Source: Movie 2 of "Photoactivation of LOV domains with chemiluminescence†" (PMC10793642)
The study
The authors test whether blue light made by a chemical reaction (luminol and H2O2, catalysed by horseradish peroxidase, HRP) can act on LOV domain proteins, using coated beads, giant unilamellar vesicles (GUVs) and neutrophil-like cells.

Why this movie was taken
It is a cell-free test with a protein in solution. A GUV (POPC with 30 mol% negatively charged POPG) contains HRP; luminol (200 µM) and H2O2 (500 µM) are added outside and can cross the membrane. BcLOV4-mCherry (200 nM), known to bind negatively charged membranes under blue light, is in the outside solution. Red: membrane dye DiD. Green: BcLOV4-mCherry. Single merged confocal view; GUVs were tethered to a supported lipid bilayer to limit movement. Printed clock 00:00:00 to 02:00:00 (h:min:s), about 15 s per distinct frame. Scale bar 10 µm.

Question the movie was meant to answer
Does the distribution of BcLOV4-mCherry relative to the vesicle membrane change over two hours, and if so, when and where?

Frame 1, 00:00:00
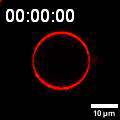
The system is a cell-free test of whether chemically made light can move a protein onto a membrane. A giant vesicle about 21 µm across encloses HRP. Luminol and H2O2, supplied outside, cross the bilayer, and HRP oxidises the luminol to a product that emits blue light in the lumen. BcLOV4-mCherry waits in the outside solution. In work on this protein, blue light drives its flavin to bond with a cysteine in the LOV domain, which frees a membrane-binding segment that docks on anionic lipids, here POPG. The bond decays in the dark, so lasting recruitment would need continued light or dissociation slower than that decay. Binding should occur on the outer leaflet, because the protein is outside.

At the start the vesicle is intact and round. DiD marks a thin, continuous bilayer around a dark lumen, as expected because HRP is unlabelled. BcLOV4-mCherry forms no clear coat on the membrane, and at 200 nM the free protein is too dim to see at these display settings. The protein is therefore probably mostly unbound. Faint paler stretches along the membrane could be traces of bound protein or compression, and this merged view cannot separate them. The luminescence itself is not imaged, so protein position is the only readout of photoactivation.

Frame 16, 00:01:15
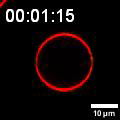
BcLOV4-mCherry has not built up on the vesicle in the first 75 seconds: DiD still dominates the membrane, and no continuous protein coat appears. Small pale spots show on the membrane at 45 seconds and again now, but they neither persist nor grow from one time point to the next, so they are not evidence of recruitment. A protein of this size should diffuse across ten micrometres or so within seconds, so delivery to the membrane is probably not what limits binding. More likely, the HRP reaction has yet to deliver enough blue light, or the bound fraction is still below what this display can show.

The bilayer stays closed and round at the same diameter, so the reagents cause no visible damage. A vesicle about 4 µm across lies against it only at 15 seconds, probably drifting through the focal plane rather than budding. The main vesicle shifts about 1 µm, and a neighbouring vesicle moves the same way, which suggests shared sample drift.

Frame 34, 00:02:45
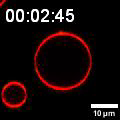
BcLOV4-mCherry still forms no coat on the vesicle at 2 min 45 s: DiD dominates the whole outline, so any bound fraction remains below what this merged view shows. One brief local signal does appear. At 1 min 45 s a small spot on the membrane carries both protein and dye signal, and a fainter one sits at nearly the same place 15 s later before it disappears. It is probably a small protein cluster or a lipid particle that carries protein, since uniform light-driven docking should brighten the outer leaflet all round.

A small DiD-rich bump then stays at the top of the bilayer from 2 min 15 s, most likely attached lipid debris or a tiny vesicle; whether it is the earlier spot after moving is unclear.

A vesicle about 9 µm across drifts in, moving roughly 4 µm in the last 15 s while the main vesicle hardly moves, so it is probably untethered. It also lacks a protein coat, but its HRP content is unknown.

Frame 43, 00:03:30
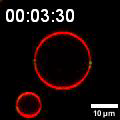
BcLOV4-mCherry still does not coat the vesicle, but at 3 min 30 s it forms the clearest local protein signal so far: a spot under 1 µm wide on the right flank of the membrane, where protein outshines DiD. A weaker spot sits higher on the same flank at 3 min and is absent 15 s later. One cluster could slide that distance, about 5 µm, along a fluid bilayer and briefly leave the focal plane; separate landings are equally possible. In cells, lit BcLOV4 can cluster, so this might be early photoactivated protein, but an aggregate touching the membrane would look the same. Faint paler stretches on the opposite flank remain within the frame-to-frame flicker.

The DiD-rich bump is mobile or loosely attached, rather than fixed as my last note implied: it is missing at 3 min, reappears slightly to the right at 3 min 15 s, then is gone again.

The untethered 9 µm vesicle drifts another 6 to 7 µm without touching the main one. Both bilayers stay round and closed.

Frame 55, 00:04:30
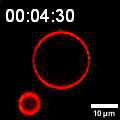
BcLOV4-mCherry still makes only brief, local contacts with the vesicle and no coat by 4 min 30 s. The protein-rich spot on the right flank is still there at 3 min 45 s, making it the first to hold nearly the same place for 15 s, but it has largely gone at 4 min. By then a compact spot with both protein and DiD signal sits on the upper right shoulder, about 2 µm from a faint mark seen 15 s earlier. That suggests a second particle, perhaps sliding along the fluid bilayer. Neither is visible at 4 min 15 s. Such turnover fits small aggregates or protein-carrying lipid particles landing, leaving or moving out of focus; early photoactivated clusters remain possible. A faint bump at the top now carries some protein signal too.

The smaller vesicle has stayed within about 2 µm, so it may be tethered or settled, contrary to my earlier reading. Its narrower, thicker outline at the end probably means the focal plane cuts it off its equator, not that it is shrinking.

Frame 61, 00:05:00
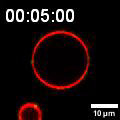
BcLOV4-mCherry still does not coat the vesicle at 5 min; its contacts with membrane remain local. The protein-bearing bump at the top is gone by 4 min 45 s. A faint protein-tinged patch lies on the outer edge at the bottom at 4 min 45 s and again at 5 min, and another faint mark appears outside the left flank at 5 min. Their outward position fits protein arriving from the solution, but both are close to the flicker, so I would not call this recruitment yet.

The smaller vesicle now carries a compact spot with protein and DiD signal on its upper right shoulder. Such spots are therefore not unique to the main vesicle, which fits protein aggregates or protein-carrying lipid particles that stick to either membrane. Light-driven clustering is not excluded.

That vesicle moves about 4 µm away in 30 s and is leaving the field while the main one barely moves, so it is probably untethered after all, contrary to my last note.

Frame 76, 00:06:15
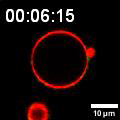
BcLOV4-mCherry still does not coat the main vesicle at 6 min 15 s, but a second membrane has come to rest against its right flank. A small vesicle first shows as a faint blur at 5 min 15 s, is a clear ring about 4 µm across by 5 min 45 s, and is a filled disc now. It probably settled from another depth and is now cut near its cap. Budding looks less likely, though so small a bud would barely shrink the parent. The two lumens show no sign of merging.

A protein-rich spot sits just below the contact, with faint signal there since 5 min 45 s. It may be an aggregate caught in the crevice or an early cluster. The left flank also stays slightly paler, but DiD is dimmer on both flanks, probably from its orientation to the laser polarisation, which would exaggerate weak protein signal.

The neighbouring vesicle did not leave, as I had suggested; it moved out of focus and returned.

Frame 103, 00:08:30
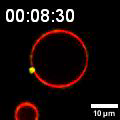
BcLOV4-mCherry makes its strongest membrane contact yet, but only at one point. A bright particle about 2 µm across (probably smaller, since it looks saturated) sits on the outer edge of the lower left flank at 8 min and again at 8 min 30 s, carrying both protein and DiD; a weaker spot lies within about 3 µm of this site at 7 min 45 s, and none is visible at 8 min 15 s. One protein-coated lipid particle or dye-binding aggregate, held against this stretch of bilayer and dipping out of the focal plane, explains this better than repeated landings. Photoactivated clustering remains possible, but light-driven docking should build up more evenly.

A more even change may be starting. Protein signal along the whole outline has stayed above its starting scatter since about 7 min 15 s and is roughly 1.4 times the starting level by the end, while DiD dims slightly. That is still too weak to call a coat, but it could be the first docked fraction.

The small vesicle had not come to rest, as I suggested: it is gone by 6 min 45 s. The main bilayer keeps its size, which argues against fusion.

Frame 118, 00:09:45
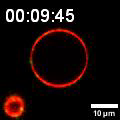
BcLOV4-mCherry still forms no obvious coat on the main vesicle by 9 min 45 s, but its signal along the whole outline has crept up to about 1.6 times the starting level, on every side and while DiD dims slightly. Such an even rise fits slow docking from solution better than landing particles do.

The brightest particle does not last at that brightness. At 8 min 45 s a much weaker spot lies about 1 µm higher on the same flank, and at 9 min another sits 4 µm further up, just outside the bilayer. One particle sliding along the fluid membrane and partly leaving focus fits this; separate landings are also possible. At 9 min 30 s a protein-rich spot appears on the upper left shoulder, its outer part with little DiD, and is gone 15 s later. That favours a protein aggregate touching from solution, though a photoactivated cluster is not excluded.

A DiD speck, probably an enclosed small vesicle or lipid fragment, moves through the lumen at 8 min 45 s and 9 min with little protein. This fits protein confined to the outside.

The smaller vesicle also carries a protein-bearing spot at 9 min 30 s and 9 min 45 s. Its changing outline fits bobbing through focus.

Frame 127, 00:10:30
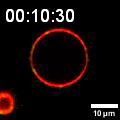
BcLOV4-mCherry is probably beginning to dock on the main vesicle: its signal along the whole outline has risen to about 1.7 times the starting level by 10 min 30 s and no longer falls back, although DiD still dominates the bilayer. The rise is on all sides, so the faint tinges on the two flanks are only where it is easiest to see, because DiD is dim there. It is far too weak to call a coat.

Stronger contacts stay patchy. One spot on the upper left shoulder is visible at 10 min 15 s and again 15 s later at nearly the same place, so it may be briefly held there. Another lies on the lower left flank only at 10 min 30 s.

The smaller vesicle drifts about 4 µm away and is partly out of view. Its protein-bearing spot, low on one side at 9 min 45 s, is indistinct at 10 min; one lies about 3 µm higher on that side at 10 min 15 s. A particle diffusing in the fluid bilayer, vesicle rotation or a second landing would all fit.

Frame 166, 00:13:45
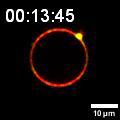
BcLOV4-mCherry is now clearly building up along the main bilayer: its signal around the outline reaches about 2.6 times the starting level by 13 min 45 s, on every side, and has risen steadily since about 10 min. DiD still dominates, so this is early docking rather than a full coat. The brief spots seen before therefore ride on a slow, even accumulation.

The largest contact so far is separate from this rise. At 13 min 45 s a saturated particle about 2.5 µm across, carrying both protein and DiD, sits on the upper right shoulder. At 13 min 30 s only a faint protein-tinged mark lies there, while a compact protein-rich spot marks the top of the vesicle about 7 µm away; neither is there at 13 min 15 s. Such quick arrival favours a ready-formed protein-lipid particle landing, or sliding into focus, over gradual assembly. Other compact spots touch this upper right quarter at 11 min, 11 min 45 s and 12 min 30 s, and none persists.

The smaller vesicle drifts out of view by 12 min 45 s, while the main one stays in place, round and closed.

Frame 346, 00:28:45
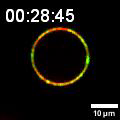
BcLOV4-mCherry accumulates on the main vesicle until an uneven coat surrounds it. Protein signal along the outline climbs steadily, is half-way to its later level by about 20 min and near 90% of it by 27 min, on every side. Slow build-up fits a growing pool of photoactivated protein under weak luminol light, but slow light-independent adsorption to POPG cannot be excluded here. A small focus shift at 26 min 30 s adds little to the rise.

The saturated particle proves to be a sticky contact. It slides about 9 µm clockwise along the bilayer between 13 min 45 s and 15 min 45 s, and from 15 min a small vesicle about 4 µm across is joined to the main one through this protein-rich spot, until about 16 min 30 s. A larger protein-rich mass with a small DiD ring touches the lower left from 26 min 45 s to 27 min 15 s. BcLOV4 may bridge membranes at such seams, though a lipid-protein aggregate could do the same. Neither contact leaves a lasting patch or fusion.

DiD specks in the lumen at 14 min 30 s, 16 min 30 s and 24 min 15 s carry little protein, so BcLOV4 stays outside. The finer patches differ completely from one view to the next, as mobile clusters or exchanging protein would.

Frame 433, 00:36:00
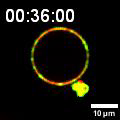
BcLOV4-mCherry stays on the main vesicle as an uneven, nearly all-round coat whose total signal has levelled off since about 29 min, so binding and loss may be close to balance.

One protein-rich patch stands out from the flicker and moves as a unit. It lies low on the right flank at 30 min and 31 min 45 s, then travels up that flank to the upper right shoulder by 35 min 30 s, about 20 µm along the bilayer. A short DiD-rich projection, 1 to 2 µm long and with almost no protein, points into the lumen beside or within it at 31 min 45 s, 33 min and 35 min 30 s. Patch and projection therefore probably form one mobile structure: a cluster of bound BcLOV4 with an inward membrane tubule at its base. An enclosed lipid fragment stuck to the inner leaflet beneath it is also possible.

At 35 min 45 s a lobed, saturated mass about 6 µm across, absent 15 s earlier, arrives at the lower right, rich in protein and DiD. It probably drifted in ready-formed, perhaps as lipid debris or small vesicles clumped by bound protein. A DiD-rich fragment lies between it and the bilayer at 36 min; the bilayer stays round, with no sign of fusion.

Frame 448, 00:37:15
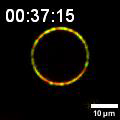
BcLOV4-mCherry keeps its uneven, nearly all-round coat on the main vesicle, while the large protein-lipid mass leaves after only a brief encounter. The mass has turned and pulled slightly off the bilayer by 36 min 15 s, lies about 4 µm further away as a disc some 4 µm across at 36 min 30 s, then dims and is essentially gone by 37 min. It probably tumbled and drifted out of the focal plane rather than dissolving. It was therefore not firmly stuck. The bilayer it touched shows no lasting protein patch, dent or size change, so it was not an obvious source of the coat.

The fine protein-rich stretches rearrange completely every 15 s: both flanks are protein-rich at 37 min but muted at 37 min 15 s, when the upper shoulders are stronger. They therefore move, or exchange with solution, too fast to follow, unlike the larger patch that climbed the right side; that patch is no longer distinct here and may have left the focal plane. Total binding shows no clear net change.

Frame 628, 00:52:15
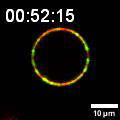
BcLOV4-mCherry holds its uneven, nearly all-round coat with no net change, so the level has now been steady for about 23 minutes. In other work this protein leaves bacterial surfaces within about a minute of darkness (PMC13137770). Slow release of single proteins is therefore an unlikely reason; continued luminol light, clustering or light-independent attachment would each hold the coat, and luminescence is not imaged.

A protein-rich patch slides along the bottom of the vesicle from about 44 to 47 min and lies on the lower left from 50 min; it may be one mobile cluster. DiD-rich projections point into the lumen near such patches at 43 min 15 s, 45 min, 49 min 30 s to 50 min and 51 min 30 s, the last 3 to 4 µm long. Each stays in focus only briefly, but their repeated return beside protein-rich membrane makes an attached inward tubule more likely than a free fragment. The projection carries little protein although the membrane at its base is rich in it, so BcLOV4 may be excluded from the narrow, inward-curved tube, or the lipid may lie on the inner side.

The finer spots still reshuffle between successive views. The bilayer stays round and closed.

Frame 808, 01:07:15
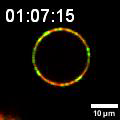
BcLOV4-mCherry remains as an uneven, nearly all-round coat, but the steady level gives way to a slow decline: from 52 to 67 min its signal averages about 9% below the preceding steady level, while DiD is down about 4%. Some protein may be leaving as luminol light fades, for example because HRP or its substrates run down; bleaching of mCherry or a small focus change could do the same.

The inward projection is the clearest event. It stands on the lower left in most views from 52 min 45 s to 54 min 45 s, on the left flank at 57 min 30 s, upper left at 58 min 15 s, upper right at 62 min and lower right at 64 min 15 s, usually on a protein-rich patch. It is now 3 to 4 µm long, against 1 to 2 µm at 33 min, and still nearly free of protein. One tubule that has lengthened and wanders through the fluid membrane, in and out of focus, explains this best. In other charged vesicles, leaflet asymmetry drives inward nanotubes without any protein (PMC6081385), so BcLOV4 need not have caused it.

Fine patches elsewhere reshuffle between views. The bilayer stays round and closed.

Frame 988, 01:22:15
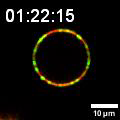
BcLOV4-mCherry remains bound as an uneven, nearly all-round coat, at a level about 16% below the steady period before 52 min but almost flat within this interval. DiD is down about 5% over the same time, so part of the loss may be bleaching or focus; the rest would fit slow net release.

The bound protein still reshuffles between views 15 s apart. About eleven protein-rich spots line the outline at any time, 5 to 6 µm apart, including four on the lower left at 1 h 22 min, and this number is no lower than at 30 min. Clusters diffusing in a fluid bilayer should meet within minutes, so if they stuck on contact, fewer and larger ones would be expected by now. They probably break up, exchange protein with solution or do not fuse, though one optical section misses most of the surface.

Protein-bearing particles pass in the solution: one under 1 µm wide about 10 µm outside the vesicle at 1 h 17 min, and one about 2 µm wide, also rich in DiD, at a similar distance at 1 h 19 min. Such particles could supply some of the spots, with or without light. The bilayer stays closed, and no clear inward projection is visible.

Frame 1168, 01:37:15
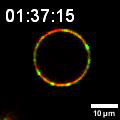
BcLOV4-mCherry stays bound as an uneven, nearly all-round coat whose signal changes little in this interval, averaging about 18% below the steady period before 52 min, against about 6% for DiD. The decline is therefore slowing rather than accelerating. Protein remains lowest on the left side, partly real, because DiD has not fallen as much there.

Protein-rich sites do not stay at fixed places: the pattern around the outline in one view says nothing about the pattern 15 s later. POPC and POPG should mix as one fluid phase, so stable lipid domains are unlikely to hold the protein. Single proteins diffusing freely should smooth a 2 µm patch within seconds, so the patches are more probably mobile clusters that form, break up and exchange with solution; weak signal per view adds some graininess. Compact spots still number about eleven, several micrometres apart, with no merging into fewer, larger ones.

The bilayer stays round and closed at nearly the same diameter, around a dark lumen.

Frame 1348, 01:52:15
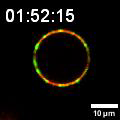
BcLOV4-mCherry remains on the vesicle as an uneven, nearly all-round coat, now about 21% below its steady level before 52 min, against about 8% for DiD. The loss is not even: the lower left has dropped by about 30%, the upper right by less than 10%. Brief protein-rich moments still return on the left, at the top left at 1 h 47 min and along the left flank at 1 h 52 min, but the side as a whole stays lower. Uneven release is possible, as is a slight tilt or shift of the focal plane.

The bound protein keeps regrouping between successive views. A patch about 2.5 µm long marks the top at 1 h 39 min, and the right side is strongly coated at 1 h 42 min and muted by 1 h 52 min. DiD is normally bright at the top, so the patch there is probably real local enrichment rather than an effect of dye orientation. Moving clusters or exchange with solution could explain this.

The bilayer stays round, closed and nearly unchanged in size around a dark lumen, so nearly two hours of reaction and binding cause no visible membrane damage.

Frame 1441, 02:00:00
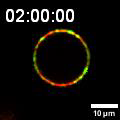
BcLOV4-mCherry ends the two hours still bound as an uneven, nearly all-round coat, at a level about a fifth below its peak period and no longer clearly falling. DiD is down about 8% over the same time, so bleaching or focus could account for some of the loss, and slow release as luminol light fades for the rest.

The bound protein keeps regrouping: several spots line the right side by 1 h 53 min 30 s, and the bottom is DiD-dominated at the end. Spots recur at the top and the upper left shoulder, but with about eleven spots around the outline, one lies within 2 µm of any given place about two-thirds of the time. Such recurrence is what chance predicts, so it gives no sign of fixed binding sites.

Over the movie, protein rose slowly from about 7 min, reached a full if uneven coat by 29 min, held steady to about 52 min, then declined by about a fifth around an intact vesicle. This fits recruitment by luminol light, but without an HRP-free or dark vesicle here, light-independent adsorption remains possible.

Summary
HRP inside a POPC/POPG vesicle oxidises luminol that crosses the bilayer with H2O2, making blue light in the lumen. In other work, blue light makes BcLOV4 expose a segment that docks on anionic lipids; here that should be the outer leaflet, because the protein is outside. At 0 min DiD marks the bilayer and BcLOV4-mCherry forms no visible coat. A weak, even rise along the outline begins at about 7 min, reaches 2.6 times the starting level by 13 min 45 s, is half-way by about 20 min and becomes an uneven, nearly all-round coat by 28 min 45 s. Brief spots and protein-lipid particles touch the membrane throughout; one particle slides about 9 µm and joins a small vesicle to the main one from 15 to about 16 min 30 s. Binding is steady from 29 to 52 min, then falls by about a fifth by 2 h, against 8% for DiD. A DiD-rich inward projection on a protein-rich patch wanders along the membrane between 32 and 64 min. The vesicle stays round and closed, its diameter within about 3%.

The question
Yes, the distribution changes: BcLOV4-mCherry goes from no visible coat at 0 and 5 min, through weak all-round signal at 10 to 14 min, to an uneven, nearly all-round coat by 28 min 45 s that is still present, somewhat weaker, at 2 h. The lumen and the DiD specks in it stay almost free of protein, so protein does not visibly enter. The movie answers when and where clearly for this one vesicle, within a merged view whose flanks exaggerate protein because DiD is dim there. It answers only partly why. Luminescence is not imaged, no dark, HRP-free or luminol-free vesicle is shown, and scanning light might contribute. The protein's identity also rests on the likely movie assignment; a companion vesicle movie of the same paper shows a much smoother coat, which at least fits a different protein.

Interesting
1. Bound protein stays patchy for over 90 minutes, and the fine pattern is unrelated from one view to the next 15 s later, with about eleven spots at any time. The coat in the companion movie is about three times more even. Clusters that form, break up or exchange with solution could explain this. I am fairly confident of the patchiness, less of the cause. Faster separate-channel imaging, FRAP and single-particle tracking would test it.

2. The coat rises slowly from about 7 min, holds from 29 to 52 min, then declines by about a fifth. In other work BcLOV4 leaves membranes within about a minute of darkness (PMC13137770, PMC9308134), so the long coat suggests continued light, clustering or light-independent binding, and the decline could be fading light, bleaching or focus. The timing is well supported, the cause is not. Measuring luminescence alongside binding, with dark and HRP-free controls, and quenching the reaction during the steady period would separate these.

3. An inward DiD-rich projection with little protein, its base on a protein-rich patch, moves about 20 µm along the right side from 31 min 45 s to 35 min 30 s, and returns at many sites until 64 min 15 s, lengthening from 1 to 2 µm to 3 to 4 µm. It is probably one attached tubule. Charged vesicles can form inward tubes through leaflet asymmetry alone (PMC6081385), so a role of BcLOV4 is a guess. Z-stacks and vesicles without BcLOV4 would help.

